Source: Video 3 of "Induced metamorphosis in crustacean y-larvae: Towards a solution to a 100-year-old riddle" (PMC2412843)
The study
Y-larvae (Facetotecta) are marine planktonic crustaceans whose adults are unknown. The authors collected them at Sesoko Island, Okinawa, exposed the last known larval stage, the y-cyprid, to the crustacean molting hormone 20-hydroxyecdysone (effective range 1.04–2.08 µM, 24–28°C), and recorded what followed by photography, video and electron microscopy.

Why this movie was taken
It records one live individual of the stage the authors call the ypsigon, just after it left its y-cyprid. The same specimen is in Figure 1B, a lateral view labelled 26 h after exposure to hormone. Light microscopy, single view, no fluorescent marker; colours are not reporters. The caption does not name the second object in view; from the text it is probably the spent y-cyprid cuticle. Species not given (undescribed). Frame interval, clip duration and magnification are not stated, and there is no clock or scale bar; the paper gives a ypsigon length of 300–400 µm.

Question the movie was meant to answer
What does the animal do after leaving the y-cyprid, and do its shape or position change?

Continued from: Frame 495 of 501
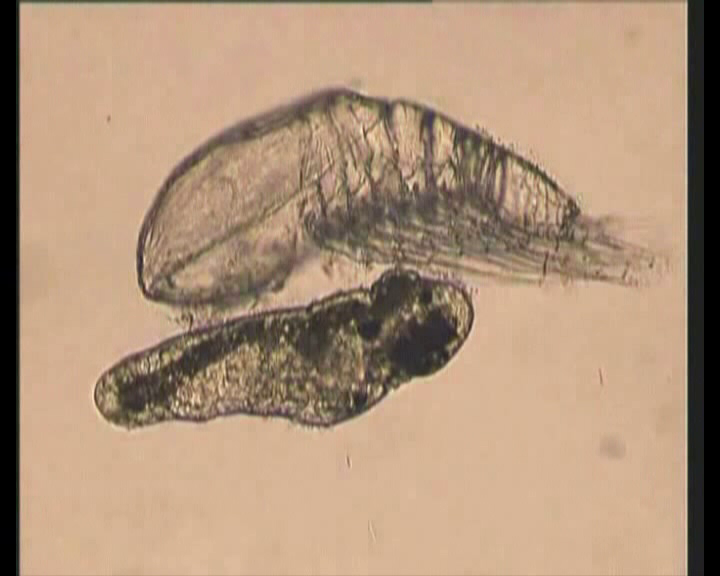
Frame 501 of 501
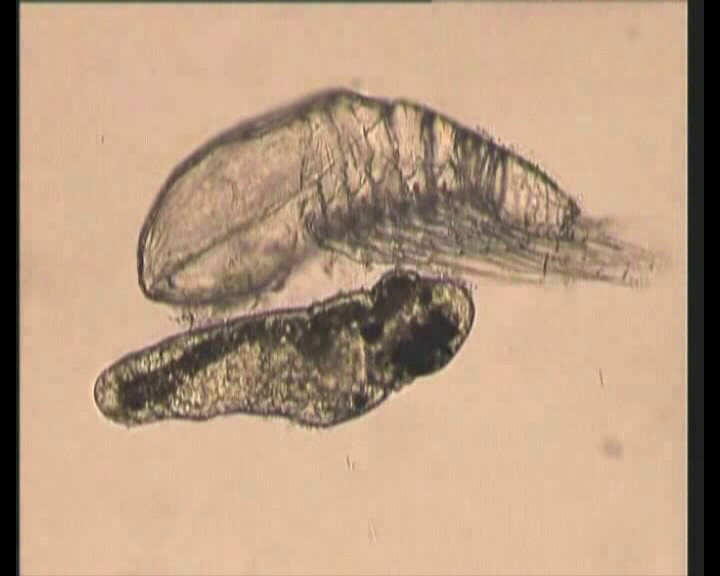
The ypsigon ends the recording holding its extended, waisted posture. Its narrow tip and broad end both shift toward the husk by about half a percent of body length, so body length hardly changes. The notches stay beside the same dense clumps, with no travelling constriction or streaming contents.

The pale transverse line becomes distinct again as a curved border of the granular region in front of the clumps. Its return over an unchanged waist argues against my earlier suggestion that a fold was opening; changing image contrast probably explains its fading, and it may be a persistent fold or internal boundary.

Across the movie, the animal bends, shortens and then lengthens again, and its cast is rolled and displaced beside it, but the animal never crawls away. Muscle acting on soft contents remains the likely mechanism. In rhizocephalan barnacles, a similarly limbless, worm-shaped and self-motile stage, the vermigon, is injected into the host; the two stages probably evolved independently [PMC2678073]. The resemblance makes a parasitic life plausible, but no host or invasion is shown here.

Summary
The ypsigon is a limbless, unsegmented, slug-shaped animal lying beside what is almost certainly its empty y-cyprid cuticle. The molt itself is not shown. In arthropods, 20-hydroxyecdysone acts through EcR/RXR to drive molting. Here it presumably triggered the replacement of a jointed swimming body by a soft sac packed with granules, possibly reserves. Without limbs, the animal moves by deforming its body wall, probably by muscle acting on nearly incompressible contents.

Only frame numbers give timing. Until about frame 370 the animal is nearly still, but its narrow tip creeps outward and toward the husk by about 3% of body length in total, partly between frames 101 and 127. A short retraction near frame 379 begins the shortening. The narrow end then swings toward the husk (frames 385–411), and shortening dominates from frame 411 to about 449. By frame 475 the body is roughly 15% shorter than before the contraction. After a cut just before frame 477, it is about 8–9% longer than at 475, though not back to its original length, and waisted. It holds that shape to frame 501, with a slight further swing toward the husk.

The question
The movie answers mostly. Shape clearly changes: the ypsigon straightens and shortens, holds the contracted shape, and is longer and waisted after the cut. The re-extension itself is unseen, but the cast lies almost exactly as it did just before the cut and unlike earlier, so the second shot almost certainly follows and the shortening was reversible. In the paper's Video 2, another ypsigon shortens and re-extends within one take.

Position changes little. The animal stays beside its cast and shows no sustained crawling or travelling contraction. From about frame 385, however, the cast rolls and tilts: its dorsal edge moves away by almost 10% of body length while the specks stay nearly fixed, and the animal's broad end follows by a few percent. Because this starts as the animal unbends against the husk, pushing is a reasonable guess; water flow is not excluded. Speed and host invasion remain unaddressed. Moving away from the cast is shown only in the paper's Video 2, and vigorous bending in Video 4.

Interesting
1. The narrow end does most of the shortening and bending, while the broad end changes little until the waist appears. In Video 2 the end with the dense dark mass leads the way out of the y-cyprid, with the posterior part still inside, so the narrow end here is probably posterior. Muscle could be concentrated there, or the dense broad end could be stiffer or attached. Confidence in the asymmetry is high, in the body axis moderate, in the cause low. Phalloidin staining, electron microscopy and timed tracking of both ends could test this.

2. The waist forms beside the dense clumps, with a pale transverse line between its notches. It could reflect circular muscle, a cuticle fold or an internal boundary. Confidence in the waist is high, in its origin low. Uncut, timed movies, muscle relaxants and serial sections would separate these.

3. Dense clumps persist in the broad, probably anterior, end, and a compact dark spot lies near the waist. They might be pigment from degenerating y-cyprid eyes, or stored material. Confidence that they persist is moderate to high, in their identity low. Following the eyes through the molt, then sectioning or staining for opsin, pigment and lipid, could identify them.

